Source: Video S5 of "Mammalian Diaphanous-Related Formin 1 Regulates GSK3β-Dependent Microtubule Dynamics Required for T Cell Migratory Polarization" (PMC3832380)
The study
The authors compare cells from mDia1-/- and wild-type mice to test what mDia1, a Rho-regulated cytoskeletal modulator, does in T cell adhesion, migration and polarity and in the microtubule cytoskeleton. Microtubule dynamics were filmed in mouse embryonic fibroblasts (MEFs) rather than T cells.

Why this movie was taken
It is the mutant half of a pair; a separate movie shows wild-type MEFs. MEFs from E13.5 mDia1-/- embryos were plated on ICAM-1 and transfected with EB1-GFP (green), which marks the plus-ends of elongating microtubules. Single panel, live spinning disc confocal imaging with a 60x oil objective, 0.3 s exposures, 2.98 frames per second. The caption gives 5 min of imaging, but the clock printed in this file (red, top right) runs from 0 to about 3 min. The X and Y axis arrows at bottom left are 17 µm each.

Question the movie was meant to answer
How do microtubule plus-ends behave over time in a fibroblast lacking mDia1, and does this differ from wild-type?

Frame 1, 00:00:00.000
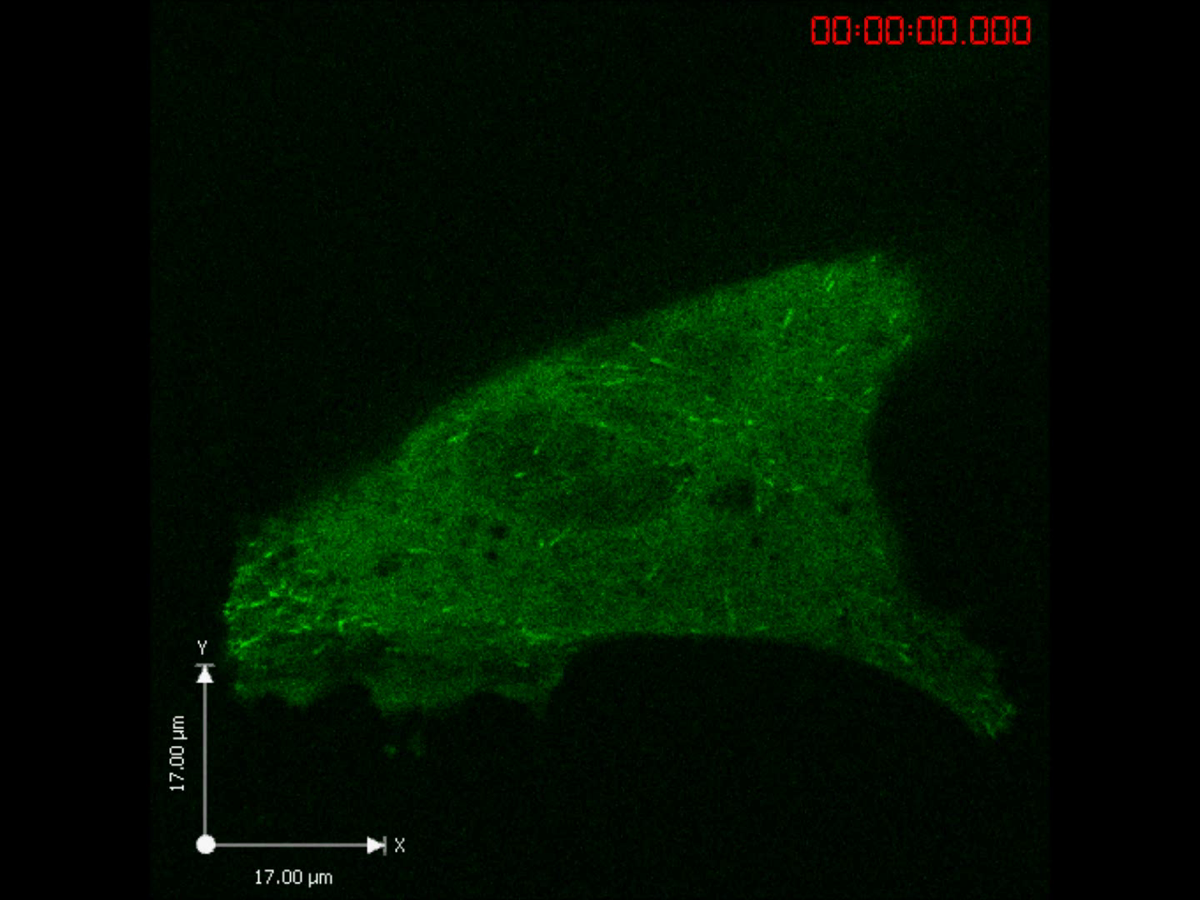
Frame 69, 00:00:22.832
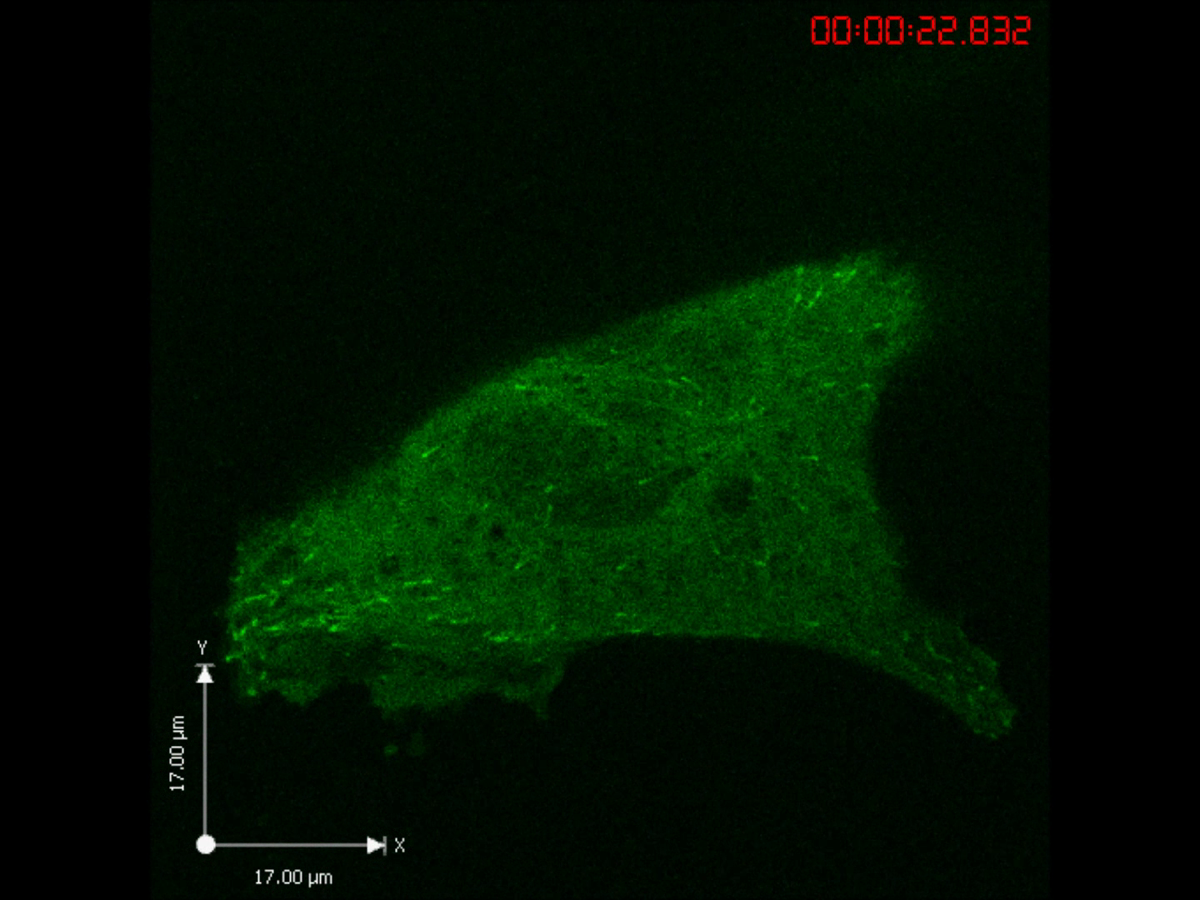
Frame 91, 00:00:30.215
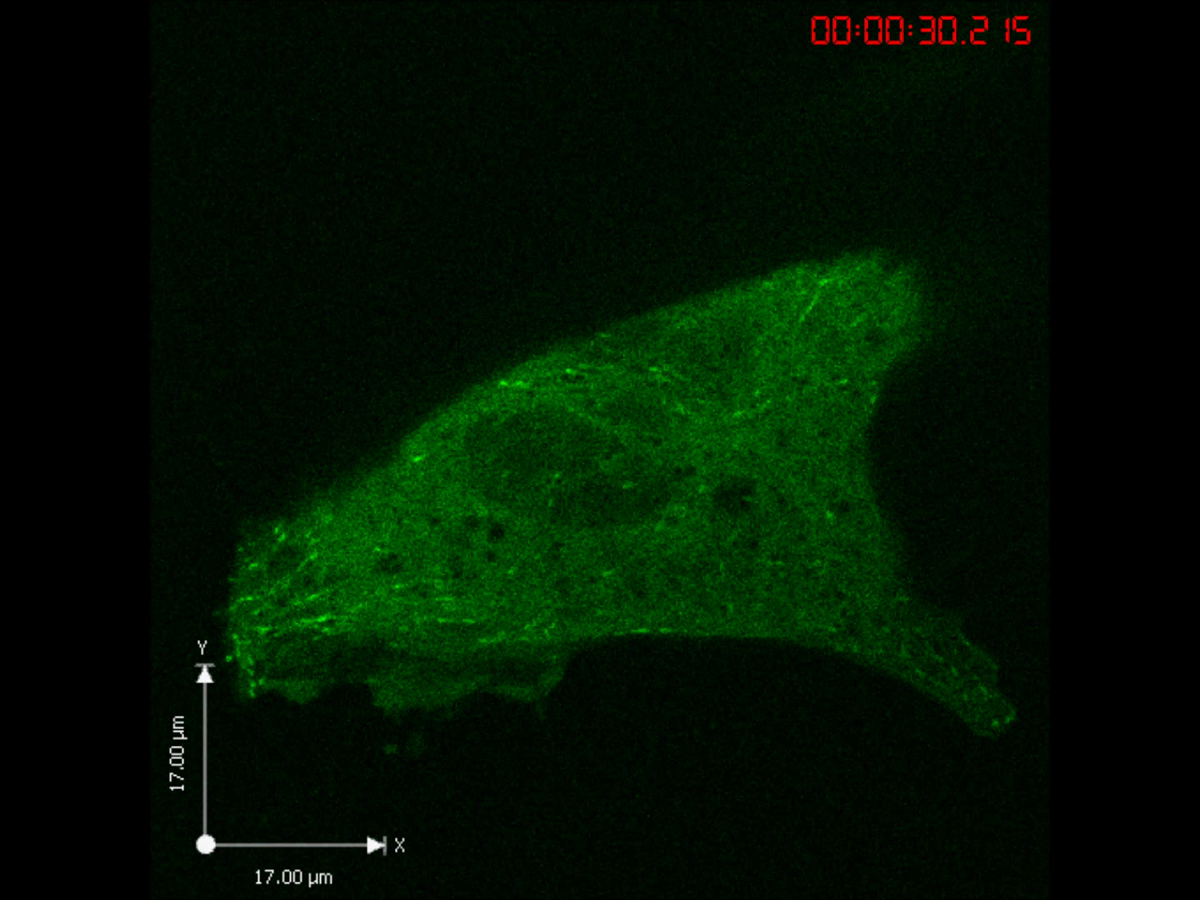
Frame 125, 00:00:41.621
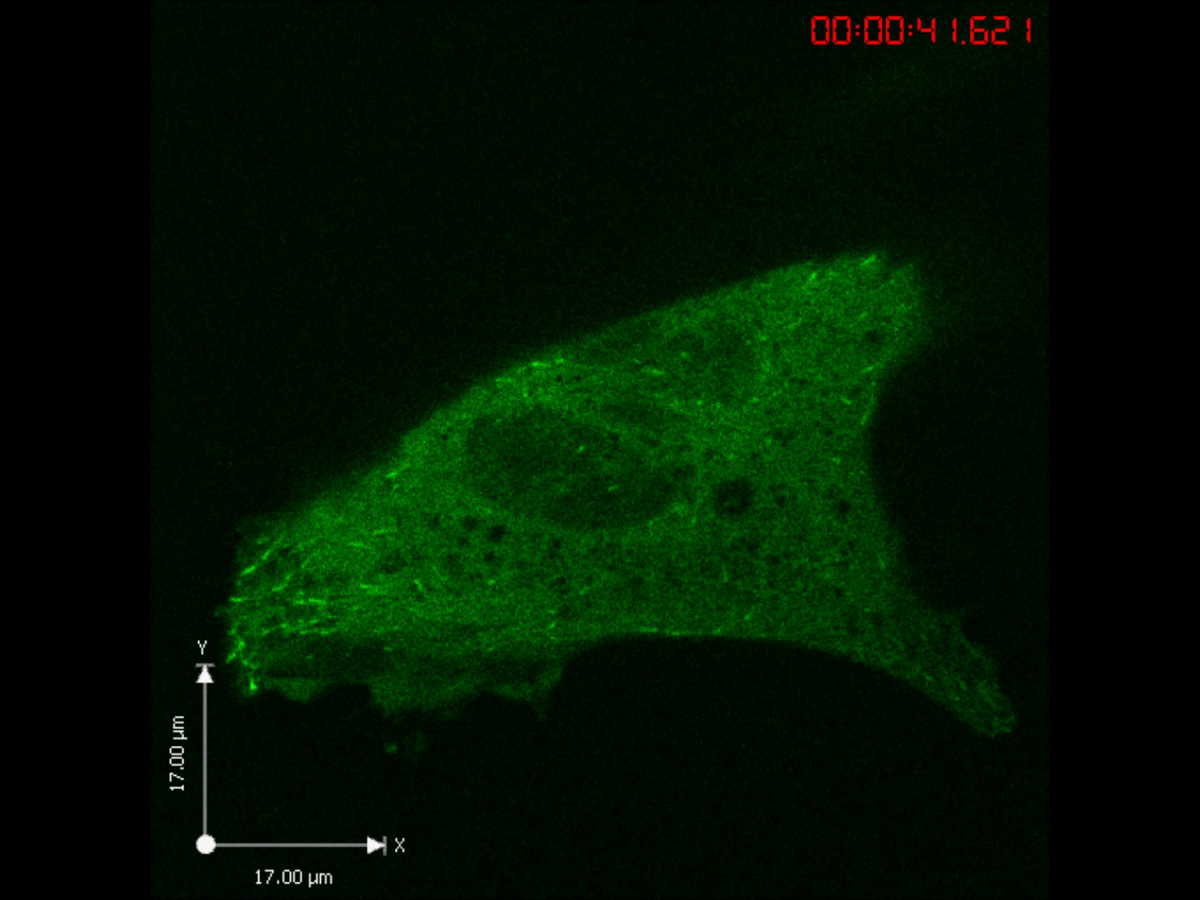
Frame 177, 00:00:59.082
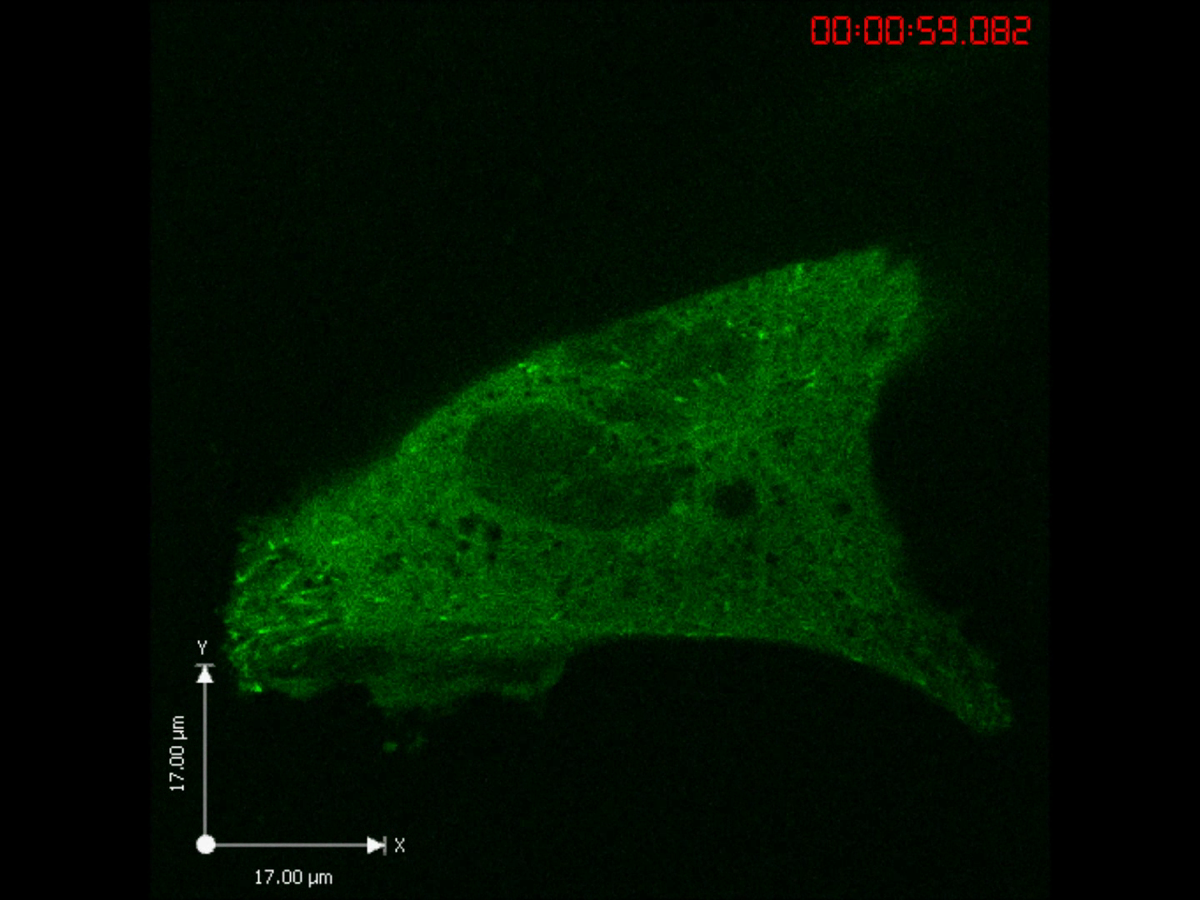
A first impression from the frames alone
The broad end holds many more growing ends than the cell body behind it appears to supply. Comets are crowded at the broad end in nearly every frame, while the region around the vacuole cluster just behind it shows only scattered ones. If all ends came straight from the centrosome at similar speeds, a comparable flow should cross that region. Three causes could explain the excess: repeated shrinkage and rescue near the edge, so that the same microtubules regrow locally; local non-centrosomal nucleation; or geometry, because a thin end packs all its microtubules into one optical section while the thick body shows only a slice. The first two would be real regional control of dynamics without mDia1.

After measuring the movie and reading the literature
Microtubule tip crowding probably reflects taper and focus
In one mutant fibroblast, growing microtubule ends really are about five times denser at one end than in the cytoplasm behind, but the narrowing of the cell and a change of focus probably account for most of it, one edge of a normal cell is also crowded, and such crowding at fibroblast margins was already published.

Two tests the claim needs cannot be run here: flux through the full cell thickness (no z-stack) and direct rescue (EB1 does not mark shrinking ends, and there is no tubulin label). What follows concerns one mutant cell.

The first reader saw growing microtubule ends crowded at one end of an mDia1-/- fibroblast and thought the cytoplasm behind could not supply them. The crowding is real: about five times denser in the end than between it and the nucleus, in 76 of 76 sampled frames. Artificial comets were recovered slightly less well in the end, so detection does not create the difference.

Does supply fall short? Two ordinary causes shrink the gap. The cell narrows 1.78-fold; per µm of cell length the excess is about twofold. The focus also changes. With the nucleus blurred (frames 1-120, 462-537) outward flux into the end is about 1.3 times that behind; with it sharp (181-360) it is 3.5 times. After scaling thresholds to brightness the values are 1.3, 1.6 and 3.2. Extra track starts in the end are likewise absent in the blurred frames 1-120 and clear in the sharp ones. Much of the missing supply may therefore travel outside the imaged slice. That is inferred from one focus excursion. Against it, most of the swing is a rise in the end rather than a fall behind, and an excess of 1.3-1.6 usually remains. Comets grow at about 10-12 µm/min throughout, so they do not queue at the edge.

Local regrowth is not excluded. Whether new comets start where one recently ended further out looked positive against whole-movie shuffles but not against a local-time null. That test found idealised rescue in a fifth of births every time, in a tenth only 55% of the time. Local nucleation has no specific support: comets brighten at their start alike everywhere.

In the single wild-type cell the right margin was denser than the zone behind in 74 of 86 sampled frames. Its lower process gains area density as it narrows while linear density does not rise, as taper alone predicts. So losing mDia1 is not required for a crowded margin; whether it changes the degree cannot be judged from one cell each.

The source paper shows pooled MEF rates (Fig. S2) and EB1 profiles in T cells (Fig. 5A), not a regional comet map for MEFs. A 2016 study of 3T3 fibroblasts already reports growing ends concentrated at the margin, with more rescues and catastrophes there. This is a sound observation of a known pattern, probably enlarged here by taper and focus. Z-stack flux would settle it.

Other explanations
1. Shrinkage and rescue near the edge. For: extra track starts at x 80-160 in frames 181-461 (over the whole movie 3.7 per µm per min in x 120-160 against 1.1-2.2 in x 200-560, but negative control tracks are 6 of 14 per min there); published 3T3 cells show it; whole-movie shuffles gave a positive test (0.33 v 0.20-0.25, p<0.001 and 0.028). Against: not above a local-time null (0.28, p=0.106), barely above lines 8-16 px aside (0.17-0.29); at shrink speeds 12-40 µm/min 0.20 v 0.17, p=0.24. Idealised spikes in 10% of births were found 55% of the time, in 20% always (60 of 60), so modest rescue is not excluded. About 30% as main cause of the excess.
2. Local non-centrosomal nucleation. For: many tracks begin in the end. Against: tracks begin everywhere, their start brightness is alike in all zones (0.77-0.78 of plateau), growth is almost all outward. Not directly tested. About 6%.
3. Pile-up by slowing. Against: similar speeds. About 2%.
4. Detection artefact. Against: recall, negatives and brightness scaling. About 2%.

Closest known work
PMC4962100 (opened), nearest: EB1-GFP in 3T3 fibroblasts. Same: growing ends concentrate near the cell margin; rescue and catastrophe counts per 100 tips rise there. Differs: normal cells, growth slows at the margin (not seen here), no formin loss. Left as new: only that one mDia1-/- MEF shows the same crowding.
PMC3404095 (opened): its introduction says lamellipodial microtubules grow more slowly and persistently than those in the lamella; study of Rac1/MARK2. Same: regional dynamics. Differs: not about comet crowding.
PMC3832380 (source, opened): pooled MEF dynamics and T-cell EB1 profiles.
PMC6035287 (not opened, abstract): CLASP suppresses catastrophes, including at physical barriers; possible mechanism only.

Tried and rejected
The time-scrambled motion filter was not a valid null: my frame order was anti-correlated with time and reversed the direction. Injected comets and negative detections were used instead. The whole-movie shift null for rescue (positive) was replaced by a local-time null (not significant), because comet numbers change with focus. The anticausal comparison was discarded because a comet always dies ahead of its own birth. Track-based crossings gave a nearly flat flux, which would favour no excess at all, but tracks fragment in the crowd; a second tracking gave 4.7-8.3 per min in the end and 3.3-6.0 in x 250-400. Fixed thresholds could have been biased by the brighter end in frames 181-360, so I repeated the flux with brightness-scaled thresholds; the pattern held. The wild-type upper-left tip had as many negative as positive detections, and that movie's scale bar is overprinted.

